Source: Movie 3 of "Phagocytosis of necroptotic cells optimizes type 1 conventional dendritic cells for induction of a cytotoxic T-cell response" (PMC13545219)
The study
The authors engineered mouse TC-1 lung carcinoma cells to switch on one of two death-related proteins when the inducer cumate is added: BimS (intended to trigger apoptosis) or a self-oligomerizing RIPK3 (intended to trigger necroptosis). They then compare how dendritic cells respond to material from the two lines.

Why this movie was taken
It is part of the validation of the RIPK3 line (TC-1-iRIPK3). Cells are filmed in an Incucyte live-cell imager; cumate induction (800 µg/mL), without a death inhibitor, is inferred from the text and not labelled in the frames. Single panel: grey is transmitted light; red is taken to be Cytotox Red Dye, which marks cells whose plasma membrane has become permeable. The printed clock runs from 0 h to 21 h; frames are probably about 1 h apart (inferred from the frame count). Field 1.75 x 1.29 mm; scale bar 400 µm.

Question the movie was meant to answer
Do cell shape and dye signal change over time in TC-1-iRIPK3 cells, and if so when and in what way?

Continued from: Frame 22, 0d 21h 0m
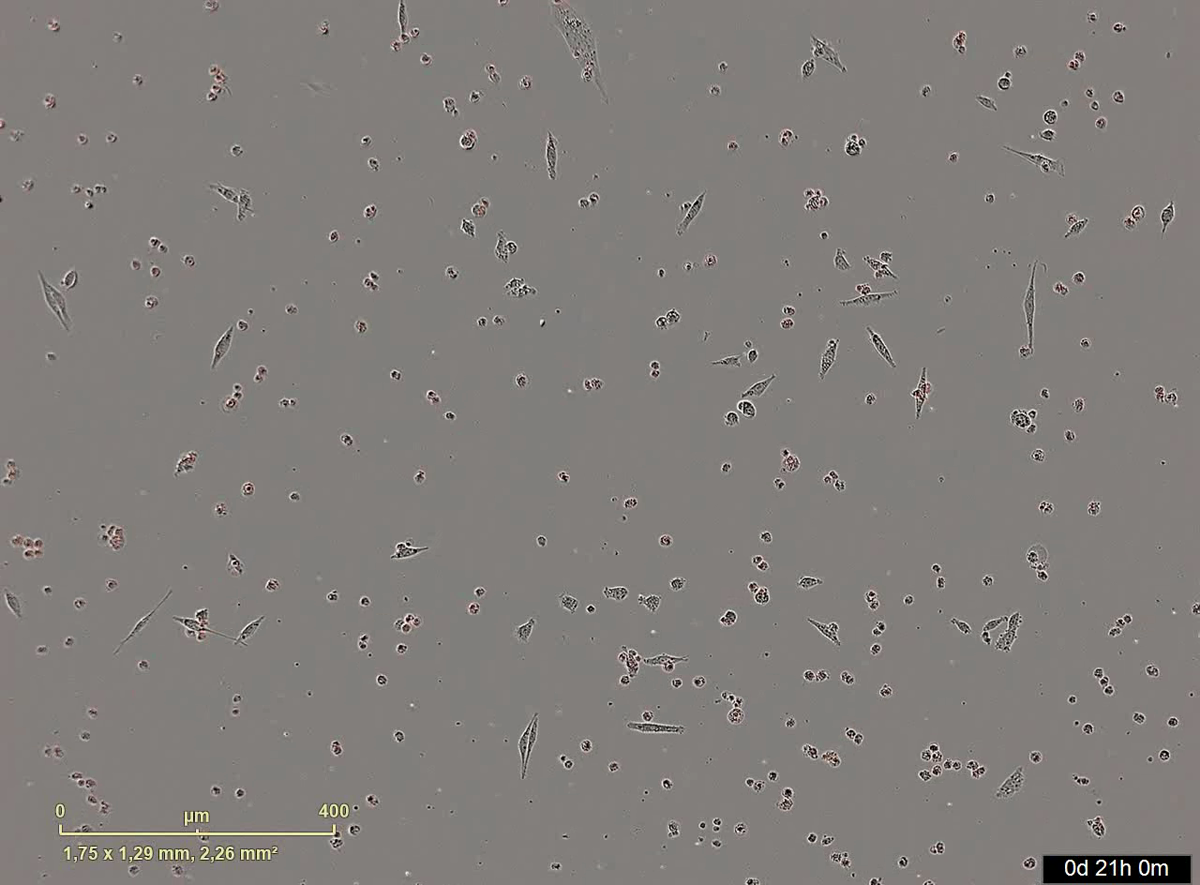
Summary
Cumate should make these TC-1 cells produce self-oligomerizing RIPK3. In other systems RIPK3 activates MLKL, which lyses the cell once enough reaches the plasma membrane (PMC7305196); neither protein is visible here. At 0 h most cells are attached spindles or polygons that exclude Cytotox Red, and through 3 h they move and divide. Dye entry begins around 5 h; stained bodies number about twenty-five at 6 h, sixty at 9 h and a hundred at 12 h, then level off as new deaths become fewer. By 21 h a few dozen attached cells survive among far more numerous corpses. Cells die asynchronously, probably because they reach a lethal RIPK3 signal at different times. Followed cells usually detach and round while still sealed, several balloon, then they collapse and stain, within about an hour or after several. Some rounded cells instead divide or respread, so rounding alone is not death. Survivors still divide between 15 and 18 h, probably with too little active RIPK3 to die.

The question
Yes, both change. Spread cells round, often swell, shrink and become small, granular bodies, while dye-positive bodies accumulate from about 5–6 h to a plateau near 12 h; compare 0, 6, 12 and 21 h. Individual cells show rounding before dye entry, and pale envelopes around a dense body appear in at least five cells from 8 h on, one widening from about 23 to 31 µm. The dye answers only in part: corpses dim by about a third between 16 and 18 h, so late brightness underestimates death.

Alone, this movie does not establish necroptosis, since apoptosis with late leakage could look similar. The companion movies help. With the MLKL inhibitor GW806742x, the same line stays mostly spread, with about ten stained bodies through 15 h and about thirty by 21 h. The inhibitor does not stop BimS cells from dying and staining, so it neither blocks death in general nor hides the dye. Most death here therefore probably depends on MLKL. Inhibitor off-targets, inferred induction conditions and the lack of an uninduced control remain.

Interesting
1. Sealed rounded cells leak after very different delays: one central cell stays sealed from 7 to 11 h, a dense body in a pale rim, and stains at 12 h, while others stain within about an hour. ESCRT-III repair of damaged membrane, known to delay death elsewhere (PMC9622947), might postpone rupture. The variation is clear; the cause is a guess. Imaging every few minutes with an MLKL reporter and ESCRT-III knockdown would test it.

2. Some cells resist: the blunt lower-centre cell stays attached and unstained from 6 to 21 h beside a corpse, and others divide. Survival is clear within this window. Low RIPK3, MLKL loss or strong repair could explain it; tagged RIPK3, survivor sorting and re-induction would distinguish them.

3. Corpses often lie in pairs or small clusters. Sisters may inherit similar RIPK3 levels and die together, or one cell may fragment, or corpses may drift together. I am unsure which. Lineage tracking with a nuclear label, compared with randomly paired neighbours, would tell.

